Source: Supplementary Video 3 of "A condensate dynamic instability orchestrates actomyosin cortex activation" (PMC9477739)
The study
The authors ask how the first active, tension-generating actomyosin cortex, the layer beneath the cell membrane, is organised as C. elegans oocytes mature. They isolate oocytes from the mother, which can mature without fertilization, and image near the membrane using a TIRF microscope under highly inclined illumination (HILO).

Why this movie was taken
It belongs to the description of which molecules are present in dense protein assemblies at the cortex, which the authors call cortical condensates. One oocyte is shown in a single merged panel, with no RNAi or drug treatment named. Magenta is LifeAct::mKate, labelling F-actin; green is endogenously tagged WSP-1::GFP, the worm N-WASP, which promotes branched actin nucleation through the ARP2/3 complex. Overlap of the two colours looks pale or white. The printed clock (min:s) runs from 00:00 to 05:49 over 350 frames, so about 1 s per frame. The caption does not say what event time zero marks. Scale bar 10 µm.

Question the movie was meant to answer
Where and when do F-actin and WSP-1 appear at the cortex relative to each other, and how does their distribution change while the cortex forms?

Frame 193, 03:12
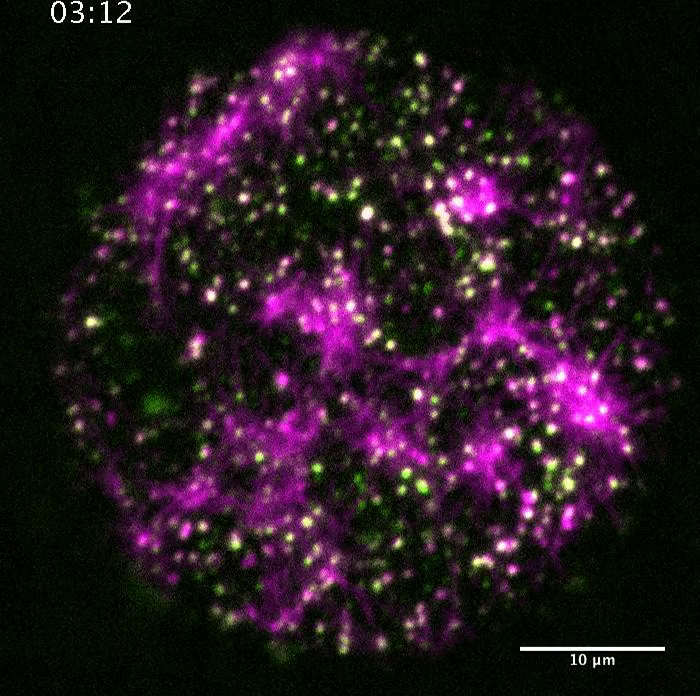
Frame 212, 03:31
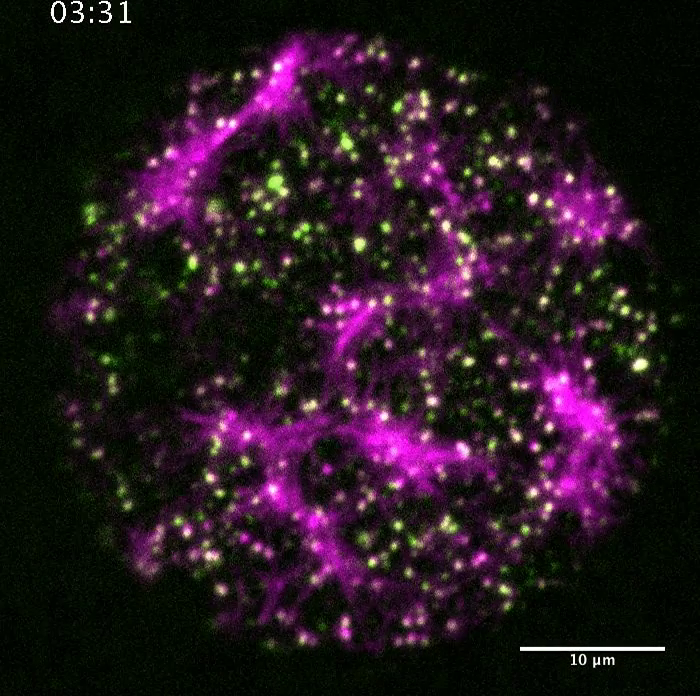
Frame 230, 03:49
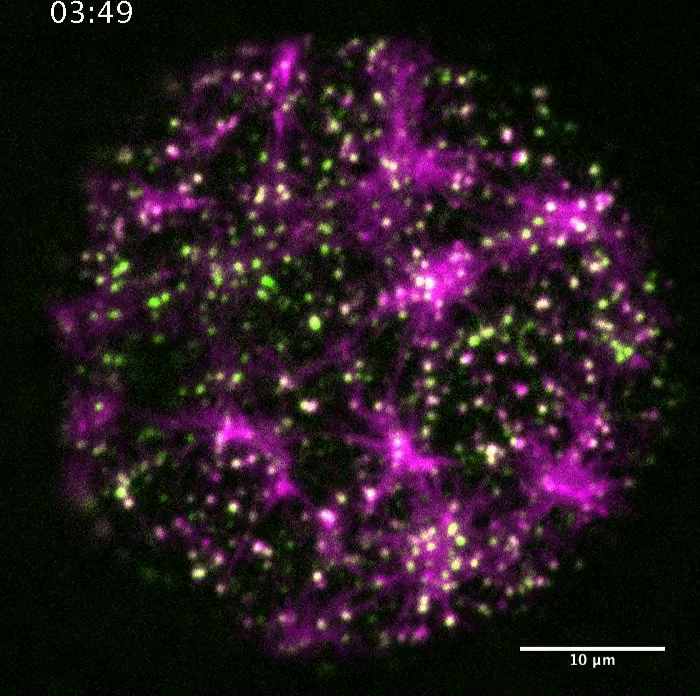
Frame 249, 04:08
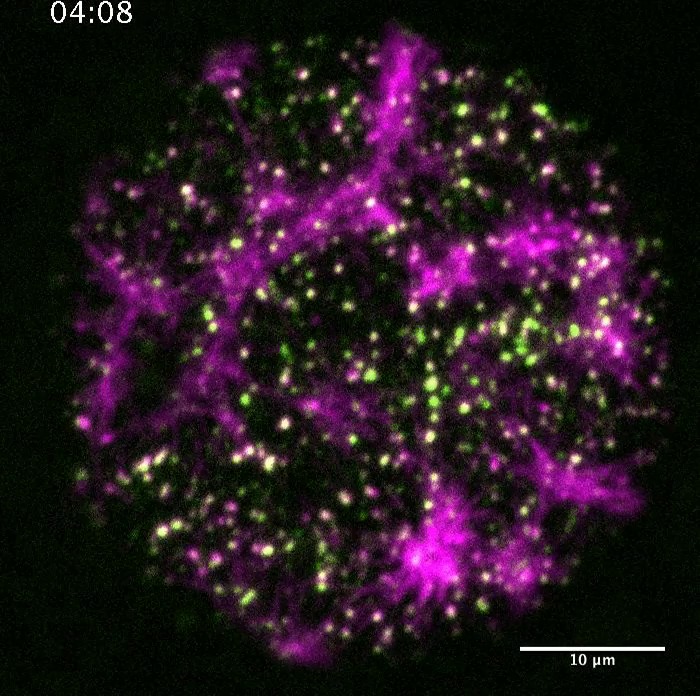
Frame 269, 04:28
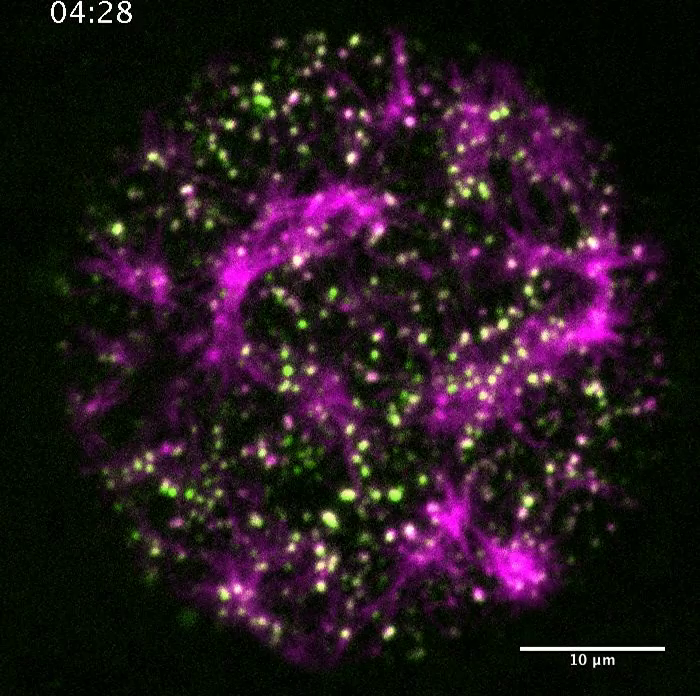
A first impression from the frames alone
A straight file of puncta keeps its line for about 40-50 s, longer than a typical punctum lives. Seen in the close-ups: puncta line up in nearly the same place at 03:39, 03:49, 03:59, 04:08 and 04:19, with sparser members around 03:29-03:31. At 03:39 meshwork overlies part of the line. At 04:08 bright WSP-1-rich members stand almost alone, and by 04:19 many have become fainter or F-actin-rich. The notes describe only the 04:08-04:18 part. The median punctum life is about 30 s, so the line probably outlasts some of its members. Inference: a thin filament bundle, a membrane fold or a residual active line may template successive puncta, giving the cortex a positional memory. Alternatively a few long-lived puncta simply hold the line.

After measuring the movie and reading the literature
Straight row is five lasting dots
A straight row of actin-nucleating protein dots in one worm egg lasted about 50 seconds because the same five dots stayed there, three of them dimming and brightening again; nothing showed new dots forming along a hidden track.

The seeding idea needs two tests: do members turn over, and are births raised on the row? Both came out against it. The test of chance alignment came out partly against my own reading, so I state that first. With 40 jittered controls, 50 s rows number 6 in this movie against a mean of 2.2, and only one control run reached 6. Overlapping windows can count one row twice, so that P of 0.025 is too small, and Video 4 shows 6 against 6.0. Chance is likely but not proved.

The row itself is real: five WSP-1 puncta over 4.9 um, seen in frames 206-257. It drifts a little, and puncta show no preference for pixel axes or compression blocks.

The five core puncta are one cohort. All 5 of 5 are found in each of 56 frames, stepping at most 1.4 px and staying well above the detection floor; the montage shows the same. Linking to an unrelated field within 1.5 px happens in 1.2% of cases, so this is not tracker error. A condensate replaced at exactly the same spot remains possible.

Births are not raised. In the core corridor 0-1 tracks start during the row, and in the longer one reaching the bottom star 5-7 do, both within the random range. The lower puncta thus turn over, as the reader suspected, but at the ordinary rate.

Survival for 50 s is common, though less than I first measured: 24% of bright tracks alive at frame 249 (88 of 366) span the row under strict linking, 44% under loose linking. The paper's median track is 8 s with a tail to about 80 s, so tracking method matters.

Three of the five dim in WSP-1 around frames 217-226 and regain it by 241-247. Extended Data Fig. 7C plots such a two-cycle condensate and calls it a rescue. That these are rescues is my inference.

The row also straightens, from 3.7 to 1.5 px rms, but 11% of jittered rows straighten as much, because rows are picked when straight. No LifeAct line is visible along it. A structure holding the cohort cannot be tested without membrane or myosin markers.

No rows appear in the source text and figures I read. What remains new is one row in one oocyte, with no cause shown.

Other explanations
Identity of the puncta (alternatives to one cohort, about 15% together):
1. A line that seeds successive puncta (the reader's idea): about 5%. Against: births not raised on the core (0-1) or on the longer corridor (5-7, P>= 0.16-0.82).
2. Re-nucleation at each fixed spot: about 9%. For: the WSP-1 dip in 3 of 5. Against: DoG never below 23.6, steps at most 1.4 px. Not separable at 1 s without photobleaching.
3. Artefact: under 1%. Pair angles and positions modulo 8 px are near uniform, no repeated frames, the row drifts.
Cause of the alignment (given one cohort):
4. A bundle, fold or contraction holds or straightens the cohort: about 20%. For: persistent-row excess, P=0.025 uncorrected, and straightening by 2.2 px. Against: 11.4% of 88 jittered rows straighten by at least 1.9 px because rows are chosen for being straight at the end; no excess in Video 4; no LifeAct line along the row. No membrane or myosin marker here, so it cannot be tested in this movie.
5. Line-wide synchrony: not shown. Mean pair correlation 0.26 is reached by 8.5% of neighbour quintets.

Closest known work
Nearest, opened: PMC9477739, the source. Same: condensates that persist in place and can regrow WSP-1. Differs: single condensates, shorter median lifetime. Left as new: only that five such condensates stood in one row, which is not shown to need a cause.
PMC11648614 (opened): N-WASP condensates on bilayers, opposed by actin; in vitro, no rows in the passages read.
PMC10569601 (opened): oocyte linear elements and subcortical microtubules; other proteins, no WSP-1 rows in the passages read.
PMC5511353 (abstract only): N-WASP at long-lasting clathrin plaques; other cells.

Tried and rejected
Two row-finders missed the target row; their counts are discarded. The third finds it. A check ran out of memory. My first row test used 5 jitter runs (2-5 rows) and understated the excess; 40 runs replace it. My first birth test covered only the core and one threshold; a check adds the longer corridor, where births occur at the random rate.
Other counts above the jittered mean, all small: main snapshots 7 against 6.7, 22 against 16.5 and 100 against 89 at three settings; strong arx-2 RNAi snapshots 14 against 8.8. Below it: Video 4 snapshots 7 against 9.5 and moderate RNAi 1 against 2.2.
Not run: a correction for overlapping windows, and births or identity in other movies. Videos 1, 2 and 7 lack WSP-1 and were not opened.

